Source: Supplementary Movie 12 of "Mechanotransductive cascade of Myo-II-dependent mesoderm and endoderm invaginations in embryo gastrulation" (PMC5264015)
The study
The authors apply controlled mechanical deformations to living Drosophila embryos around the start of gastrulation, using magnetic particles with micro-magnets or a simple needle. They ask how tissue deformation relates to myosin II and to cell and tissue shape, in normal embryos and in embryos lacking certain patterning genes.

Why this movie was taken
It is the needle test. The embryo is a snail (sna) mutant expressing Myo-II-GFP (sqh-GFP, the myosin II light chain; green). A 50 µm diameter micromanipulated needle indented the mesoderm by 3-7 µm, at its most posterior third, for 4 min. For this experiment the paper describes indentation 3 min after the end of ventral cellularization, 4 min before filming; the embryo was then turned 90° to view the ventral side. Single panel, spinning-disc microscope, 20x objective. The movie covers 576 s; no clock or scale bar is visible, and which end is anterior is not marked.

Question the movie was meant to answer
After a local indent, what do myosin II and the ventral cells of a snail mutant do, where and when?

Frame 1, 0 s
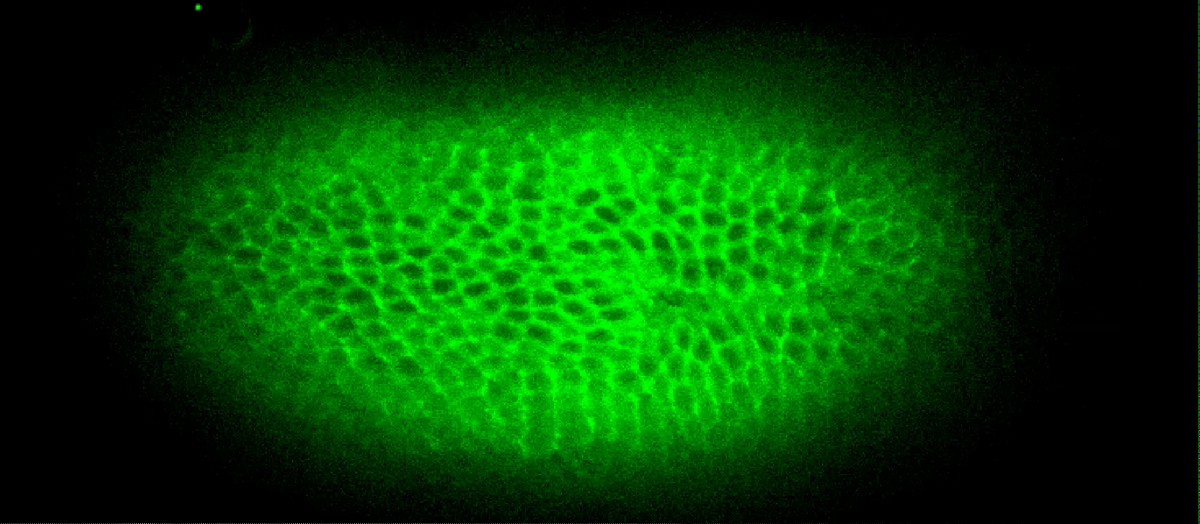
The ventral epithelium of this embryo is a single sheet of newly cellularized cells, linked by adherens junctions and wrapped around the yolk. Normally, Twist and Snail drive mesoderm invagination. Snail is needed for the early pulses of medial-apical myosin II that tug on the junctions, while Twist, through secreted Fog and Rho signalling, stabilises the myosin so that the cells constrict and the sheet folds inward. In earlier work, snail mutants lacked these pulses and did not fold, but kept Twist and Fog; mechanical indentation could partly restore myosin accumulation and folding. The needle therefore asks whether imposed strain can replace the pulses, and whether the response stays local or spreads.

The needle has already acted, so this is not an untouched baseline. Across most of the ventral surface, myosin outlines the cells and leaves their centres dark, with no continuous furrow along the midline. Near mid-embryo, however, the outlines dissolve into a diffuse myosin-rich patch, and neighbouring cells are elongated, several pointing toward it. This is probably the indented site or an early contractile focus, although a tissue dip bringing a different cell depth into focus could also blur the outlines. Along one flank, myosin forms lines across the body axis, perhaps early ectodermal polarity or obliquely viewed cell sides.

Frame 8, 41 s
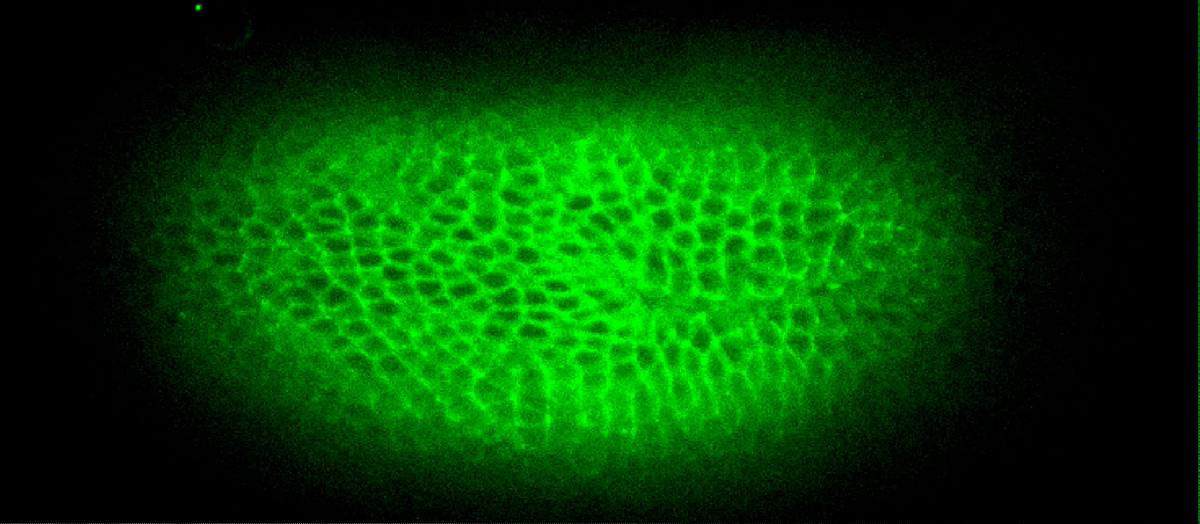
The ventral sheet is already on the move: both flanks converge on the midline beside the focus and toward one end of it, each by about 0.4 of a cell diameter in 41 s. The myosin-rich focus persists and its long slit-like cells stay on its other side. In wild-type mesoderm, cells constrict mostly across the embryo and little along it, so narrowing across the midline beside lengthwise slits suggests local contraction, though passive stretching would look similar.

On the slit side the sheet also slides along the axis, away from mid-embryo, by nearly a cell diameter, while cells at the far converging end barely move or drift the opposite way. The tissue is therefore lengthening as it narrows, probably early germband extension or a pull from that pole. Much of the focus's apparent growth toward that end is this transport, because the focus travels with its neighbours.

Farther out on the slit side, myosin-outlined junctions line up into files several cells long, probably under shared tension. Most cells there keep dark centres, so strong medial myosin has not spread across the mesoderm. No continuous furrow has formed.

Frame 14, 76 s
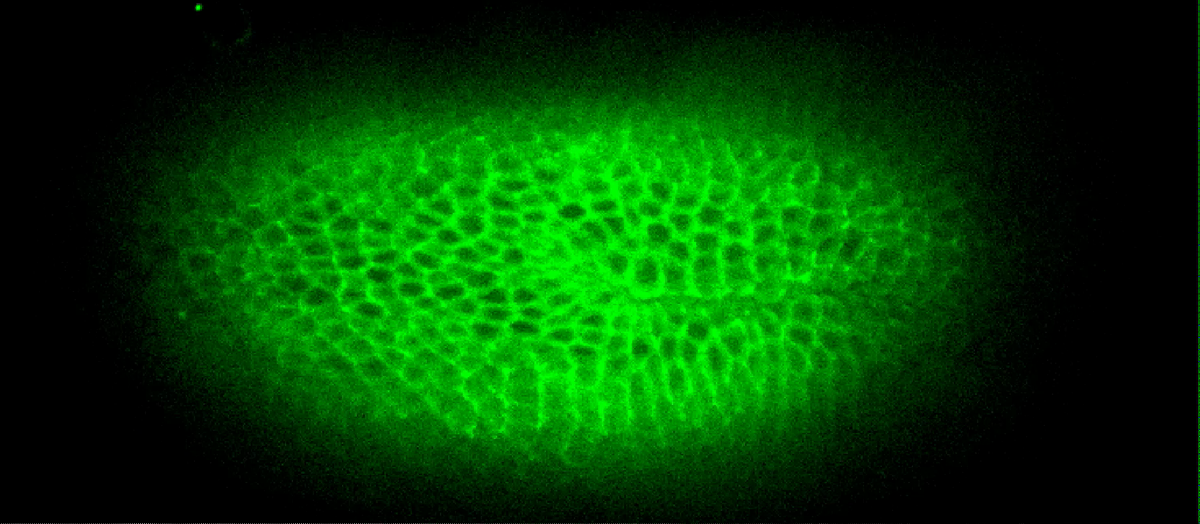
The contractile focus near mid-embryo is taking in a few cells on the slit side. Slit-like apices at its edge lose their dark centres into the myosin-rich patch, and cells just outside point radially toward it. This is what a local apical contraction pulling on its neighbours should produce, probably as myosin builds up medially, although cells sinking below the focal plane would also blur the outlines.

On the opposite side, the epithelium now shows a more continuous myosin line running out from the focus along the midline, with a narrow blurred strip between the two flanks. A faint version was there at 41 s, so this is probably a shallow crease starting to deepen and lengthen. Both flanks keep closing on it, and the strip of tissue between them is now about a fifth narrower than at 0 s. Cells beside it keep clear outlines and open centres, so myosin-rich blur remains confined to the focus and midline even though the movement reaches well into the flanks.

The slit side keeps sliding along the axis. The long straight junction files have become less continuous, so they were not a lasting tension cable.

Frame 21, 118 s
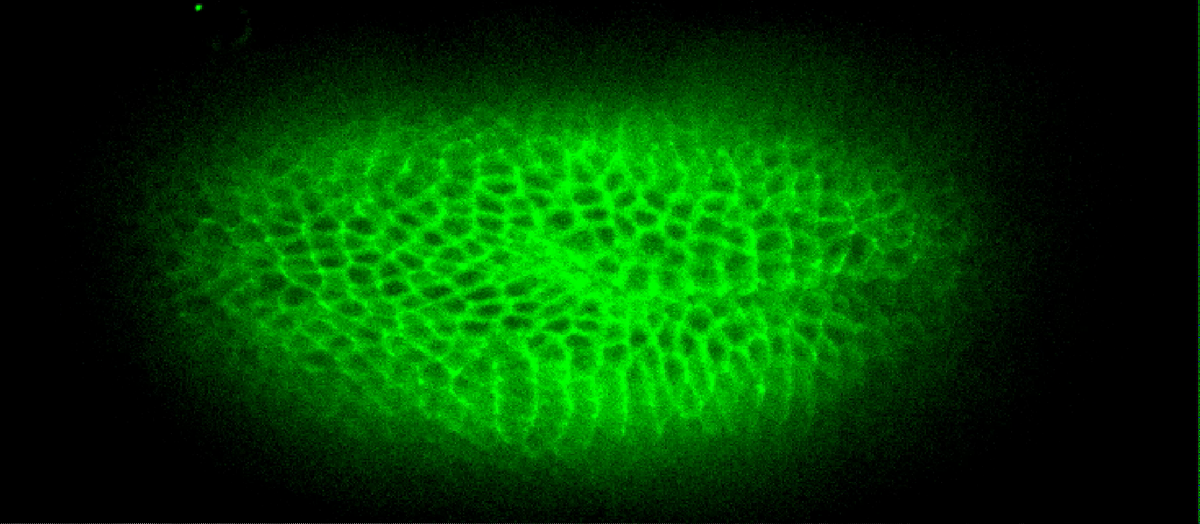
The contractile focus is gaining myosin while the crease beside it develops. The focus now stands out more strongly from the flanks, about 16% brighter than they are against 9-11% earlier. Cells bordering the crease, which had clear outlines and open centres at 76 s, now merge into a broader band of diffuse myosin joined to it. One large open cell beside the focus now shows a smaller, less distinct apex. This fits apical constriction recruiting neighbours along the axis, probably because tension passes through their junctions, but cells tipping into a deepening crease would blur in the same way and could also concentrate signal.

Both flanks still close on the crease at similar speed, so the strip between them is down to about two thirds of its starting width. On one flank, cells look longer across the axis; they are probably stretched toward the midline, although tilting could expose more of their sides.

On the slit side, narrow apices still fan out from the focus. The tissue there slides away from mid-embryo at roughly one cell diameter per minute and carries the focus with it. More distant cells keep dark centres, and there is still no full-length furrow.

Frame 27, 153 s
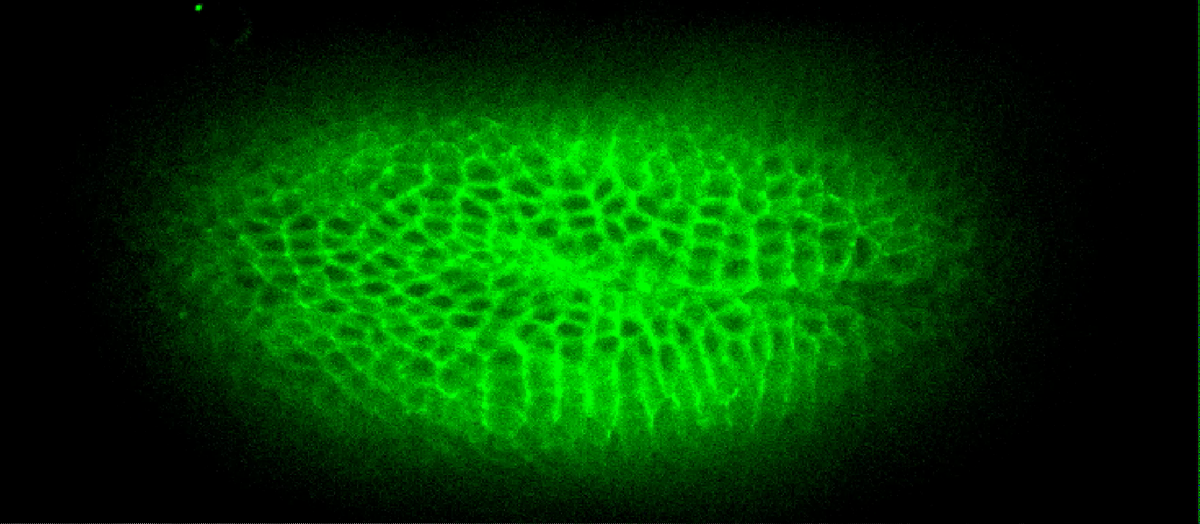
The ventral epithelium is now folding locally: the crease beside the focus has sharpened into a narrower, straighter midline groove reaching toward that end of the embryo. Cells between the focus and the groove, which still had partly open centres at 118 s, have blurred into the myosin-rich strip, so they are probably constricting, sinking, or both. Axial lengthening alone does not explain the narrowing: the strip between the flanks is down to nearly 60% of its starting width but only about a fifth longer, so visible surface has been lost there.

Both flanks feed this movement, one somewhat faster than the other. The faster flank shows longer, more prominent myosin lines across the axis, which fits lateral cells being pulled in and stretched. Tilting of their sides into view probably contributes, so the stronger lines need not mean new myosin. Cells across the groove approach too, but keep clear outlines and open centres.

On the slit side, the focus has become an oblique myosin-rich band that reaches a little farther among its neighbours and stands about 20% brighter than the flanks. It is still travelling along the axis with the tissue, so contraction has not visibly eased there.

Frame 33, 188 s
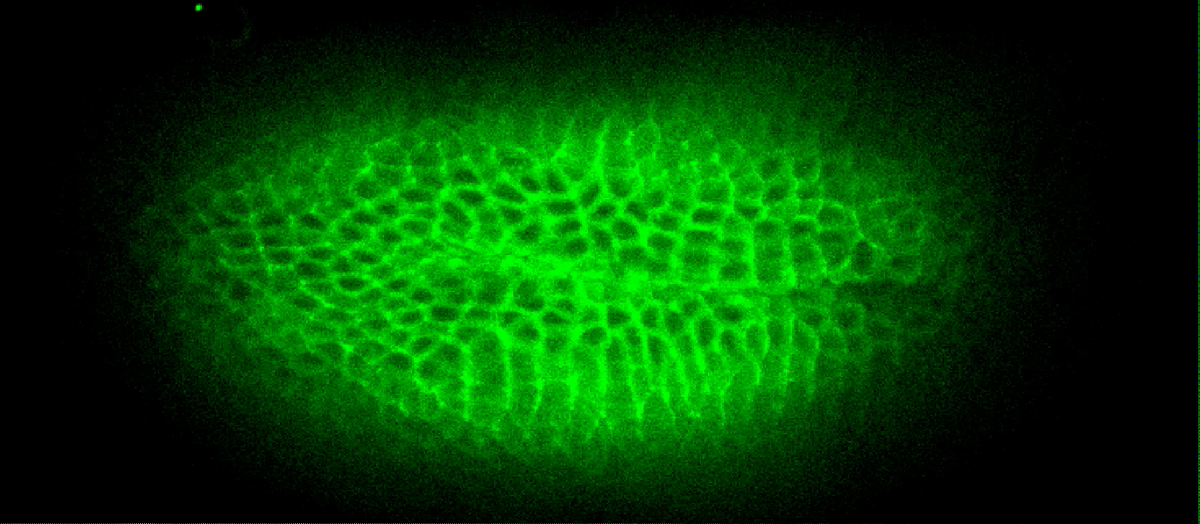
The mesoderm is drawing its contractile focus into the midline fold. The diffuse myosin patch, broad and oblique at 153 s, gradually narrows and straightens, and now runs into the groove as one almost continuous band. Fine myosin streaks also reach farther along the axis on the side the focus is moving toward, so contraction or folding is extending there. The streaks are probably the edges of very narrow apices, though sinking cells still blur the reading.

Both flanks continue inward beside the band, and the strip between them is now half its starting width. The flank with long cross-axis junctions moves about twice as fast as the one opposite. Cells next to the band keep open centres, so strong medial myosin remains restricted.

The axial slide is now at its fastest, nearly two cell diameters per minute toward the streaked end, while the grooved end has stopped drifting the other way. A gradient of this kind lengthens the sheet, as expected from early germband extension or a pull from the streaked pole.

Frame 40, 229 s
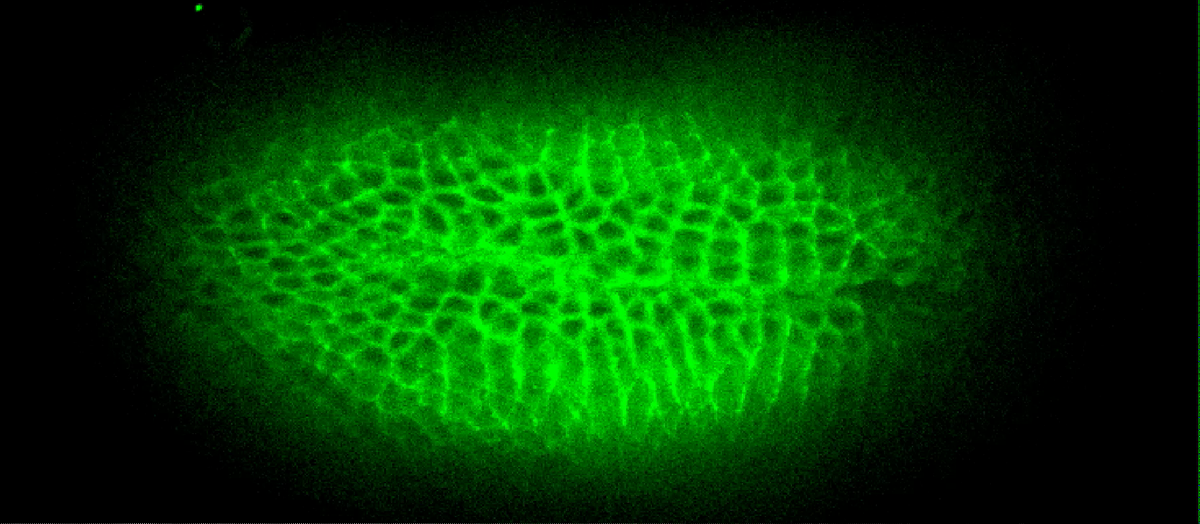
The contractile mesoderm is now spreading along the midline on the streaked side. The fine streaks seen at 188 s merge into a grainier myosin band that reaches farther from mid-embryo. The slit-like cells are therefore probably gaining medial-apical myosin, though sinking cells would also blend their outlines. Cells bordering the band have open centres, so recruitment stays confined to the midline.

The inward movement is slowing and has become clearly one-sided. The flank with long cross-axis junctions still advances, but the opposite flank has almost stopped beside the groove.

The epithelium on the streaked side keeps moving away from mid-embryo, flank cells included, and cells at the grooved end are beginning to follow slowly in the same direction. Because whole flanks travel together, early germband extension or a pull from the streaked pole now seems more likely than midline narrowing alone.

The groove does not simply sharpen further: it becomes hazier and patchier, while a dark notch opens at its far end. The notch may be a deepening dip or tissue leaving focus. There is still no full-length furrow.

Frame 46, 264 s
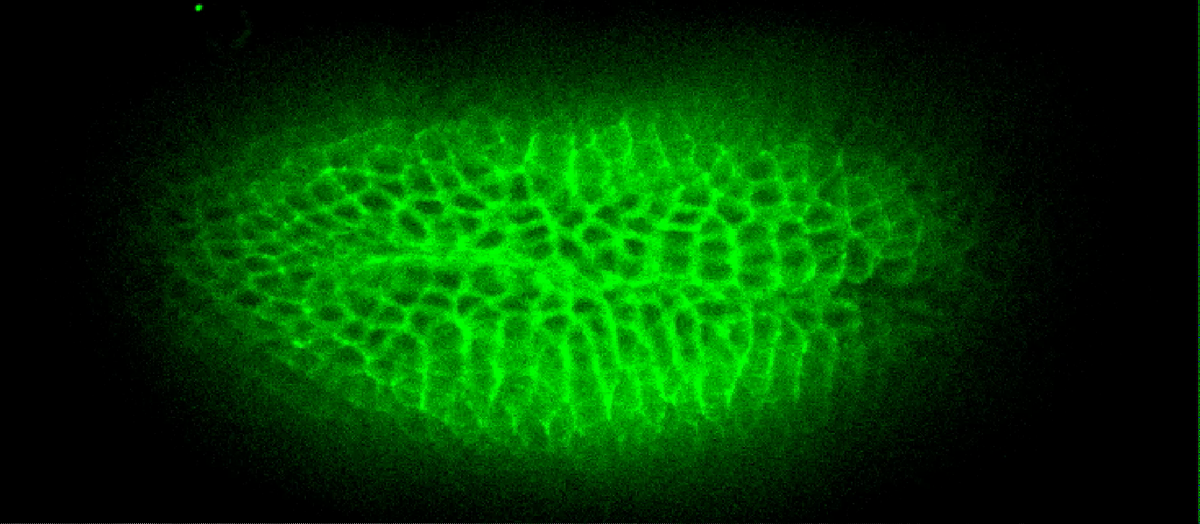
The mesoderm now appears to be folding along the streaked side. The grainy myosin band of 229 s condenses into a thin, nearly continuous midline line that lengthens toward that end, becoming clear around 253 s. Followed with the moving tissue, this line is the former focus, now narrowed to a seam. Bordering cells keep open centres, so this is more likely narrow apices gathering and tipping into a crease than myosin spreading sideways. Out-of-focus walls could still supply some of the signal.

Near the seam the two flanks have closed to about 40% of their starting separation, while the strip is only about 40% longer. Almost half of the visible surface between them has therefore disappeared, which supports constriction or sinking. At the groove's far end, narrowing has stopped. The notch there persists without clearly joining a full-length furrow.

The whole sheet slides toward the streaked end in a gradient, fast there, slower at mid-embryo and slowest beside the notch. In normal germband extension, axial cell stretching is likewise steepest toward the posterior, where the endoderm pulls [PMC4636290]. That end is therefore probably posterior, though the movie does not mark it.

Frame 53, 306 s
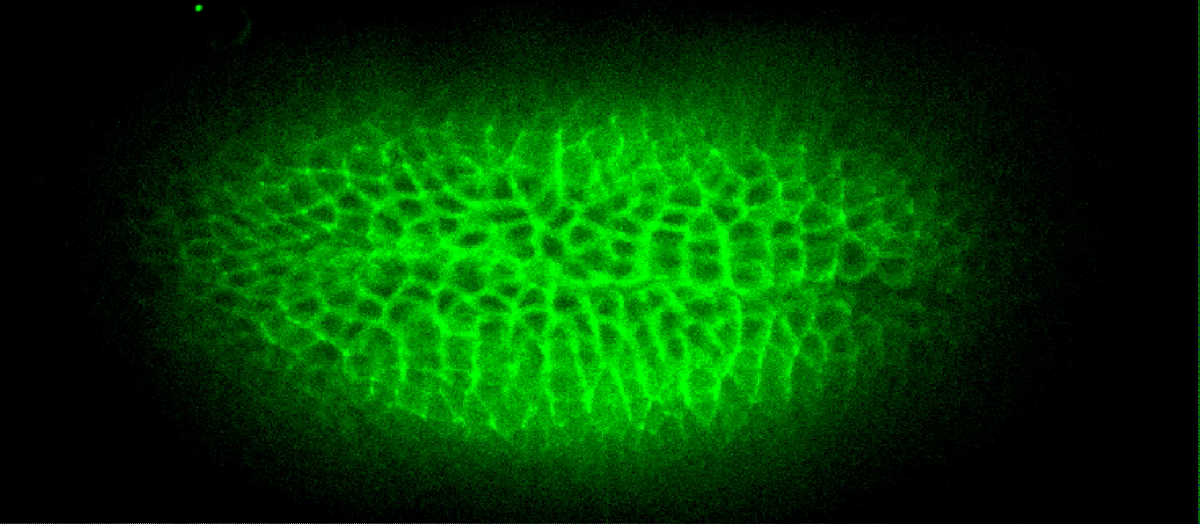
The mesoderm is no longer narrowing near mid-embryo. The flanks there hold at about 39% of their starting separation, and at the groove's far end they have stopped closing. On the streaked side, the thin midline line of 264 s loses sharpness by about 276 s and becomes a grainier band, slightly less bright relative to the flanks, while bordering cells keep wide, open apices. The contraction there has probably stopped recruiting cells and may have weakened, although a seam sinking out of focus could look similar. This former focus has by now been carried about six cell diameters from where it lay at 0 s.

At mid-embryo, by contrast, the hazy groove line sharpens again. Cells just across it acquire stronger cross-axis junctions, perhaps from tension or early polarised junctional myosin.

The tissue on the streaked side keeps sliding away from mid-embryo, flanks included, and is still slowly narrowing there. Some cells bordering the seam stretch into axial slits as it slides, without their centres filling with myosin. This favours passive stretching by axial elongation, probably early germband extension, over new medial contraction.

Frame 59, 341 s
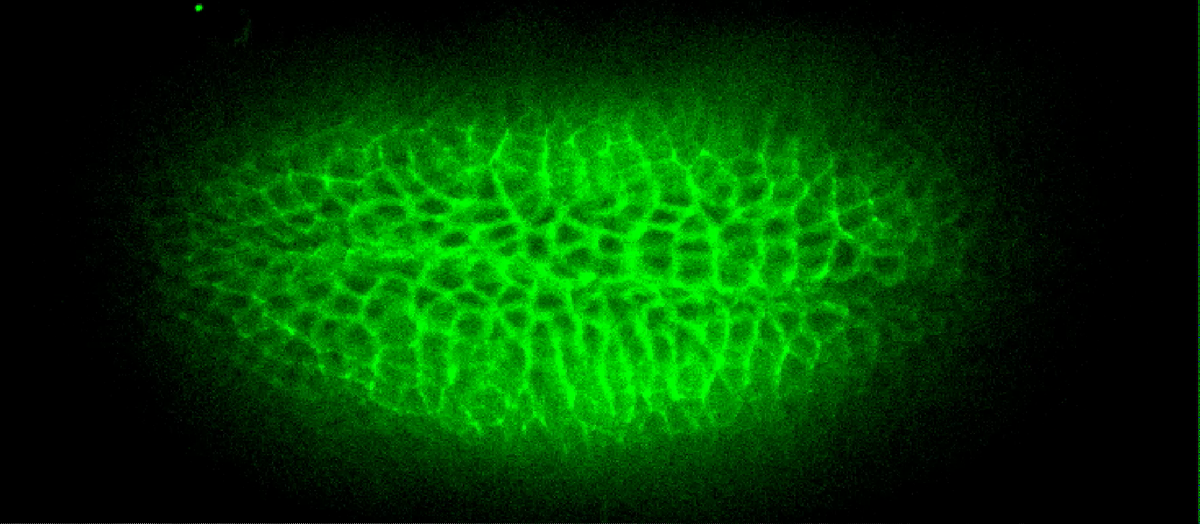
The mesoderm is still narrowing slowly on the streaked side but not at mid-embryo. The grainy band of 306 s becomes a longer, streakier seam, and open cells bordering it on one flank flatten along the axis. The seam does not brighten relative to the flanks, so these changes look more like axial stretching than a new round of contraction, although small depth changes could contribute. Cells farther from it keep dark centres, so medial myosin is not spreading sideways.

Along the groove, a crowded row of narrow apices lies against the hazy line, probably cells on the lip of the crease. The flanks are not coming closer there, and beside the notch they are already slightly farther apart than at 229 s. The crease is therefore being held rather than deepened, and may be starting to open at that end. The two segments do not form one furrow.

Axial sliding continues, largest on the streaked side and smaller near the groove, which again fits tissue extension. On the flank behind the crowded row, cross-axis and oblique junctions become longer and straighter. This suggests rising tension or planar-polarised myosin, though tilting cell sides into view could do the same.

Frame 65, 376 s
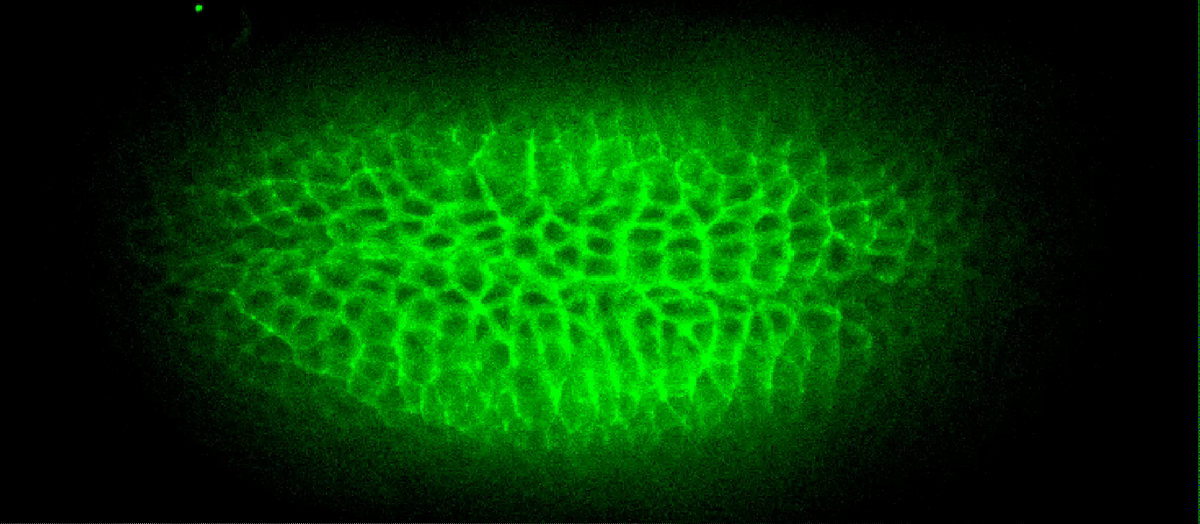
The mesoderm of the original focus has been carried well away from mid-embryo, and cells from the flanks now sit where it used to be. The small, rounded apices with clear outlines and dark centres that stand out here from about 364 s are not loosened focus cells. Followed backward, they kept dark centres throughout and came from the flank without long cross-axis lines. The former focus itself lies more than seven cell diameters toward the streaked end. It remains a thin, hazy midline strip, less bright relative to its flanks than at 229 s, so its contraction has probably weakened but has not visibly reopened.

Beside the seam, several junctions meet at a star-like, myosin-rich vertex that brightens by 376 s. It resembles the rosettes through which cells exchange neighbours during germband extension, although no completed exchange is visible. The streaked side keeps sliding away from mid-embryo, and the groove side follows more slowly, consistent with continued axial elongation.

Toward the pole on the streaked side, the midline dims between two still-sharp flanks. That end may be dipping inward, or simply curving out of focus. The groove remains a narrow line bordered by open cells, so contraction has produced no continuous furrow.

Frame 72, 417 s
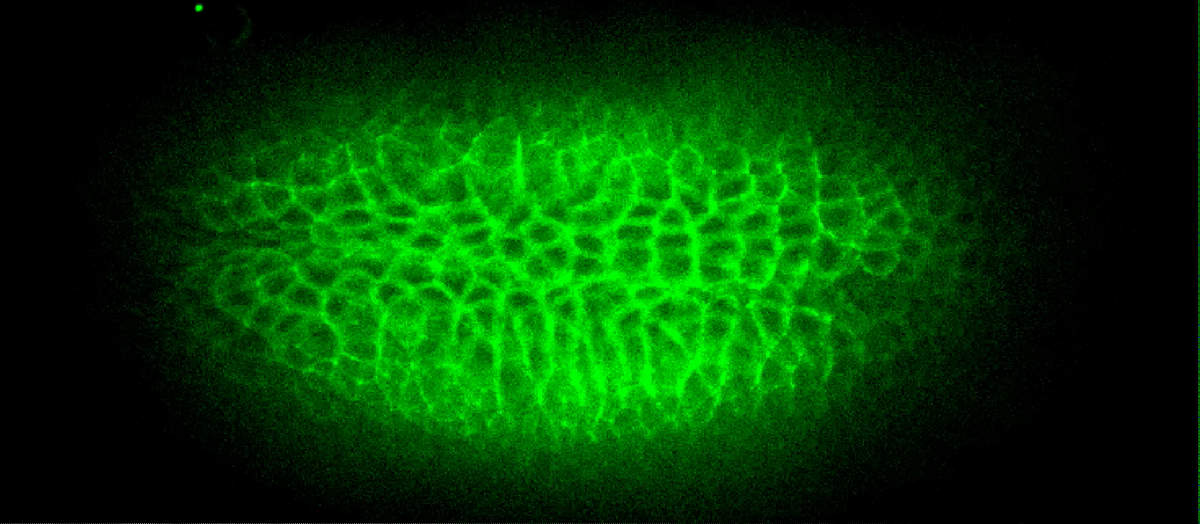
The ventral epithelium holds its width at mid-embryo while the two ends diverge: the streaked side still narrows, and the groove end slowly widens. The flank with cross-axis lines edges toward the midline on the streaked side, where its innermost cells form a row of arched apices, but the opposite flank drifts outward beside the groove. Behind the arched row, the cross-axis myosin lines become longer and more parallel. The flank is probably stretched, with cell sides tilting into view at the crease; planar-polarised junctional myosin could strengthen these lines too. The small rounded cells from the other flank keep dark centres, so medial contraction is not recruiting them as they reach the midline.

The star-like vertex spreads between about 388 and 405 s into a short line running mainly across the axis. A germband rosette would be expected to resolve along the axis, so this looks more like a transient gathering of junctions than a finished exchange, though a depth change would also alter it.

The whole sheet keeps sliding toward the streaked end, now more slowly there, with the groove side moving about half as fast. The midline remains a shallow crease bordered by open cells, without a continuous furrow.

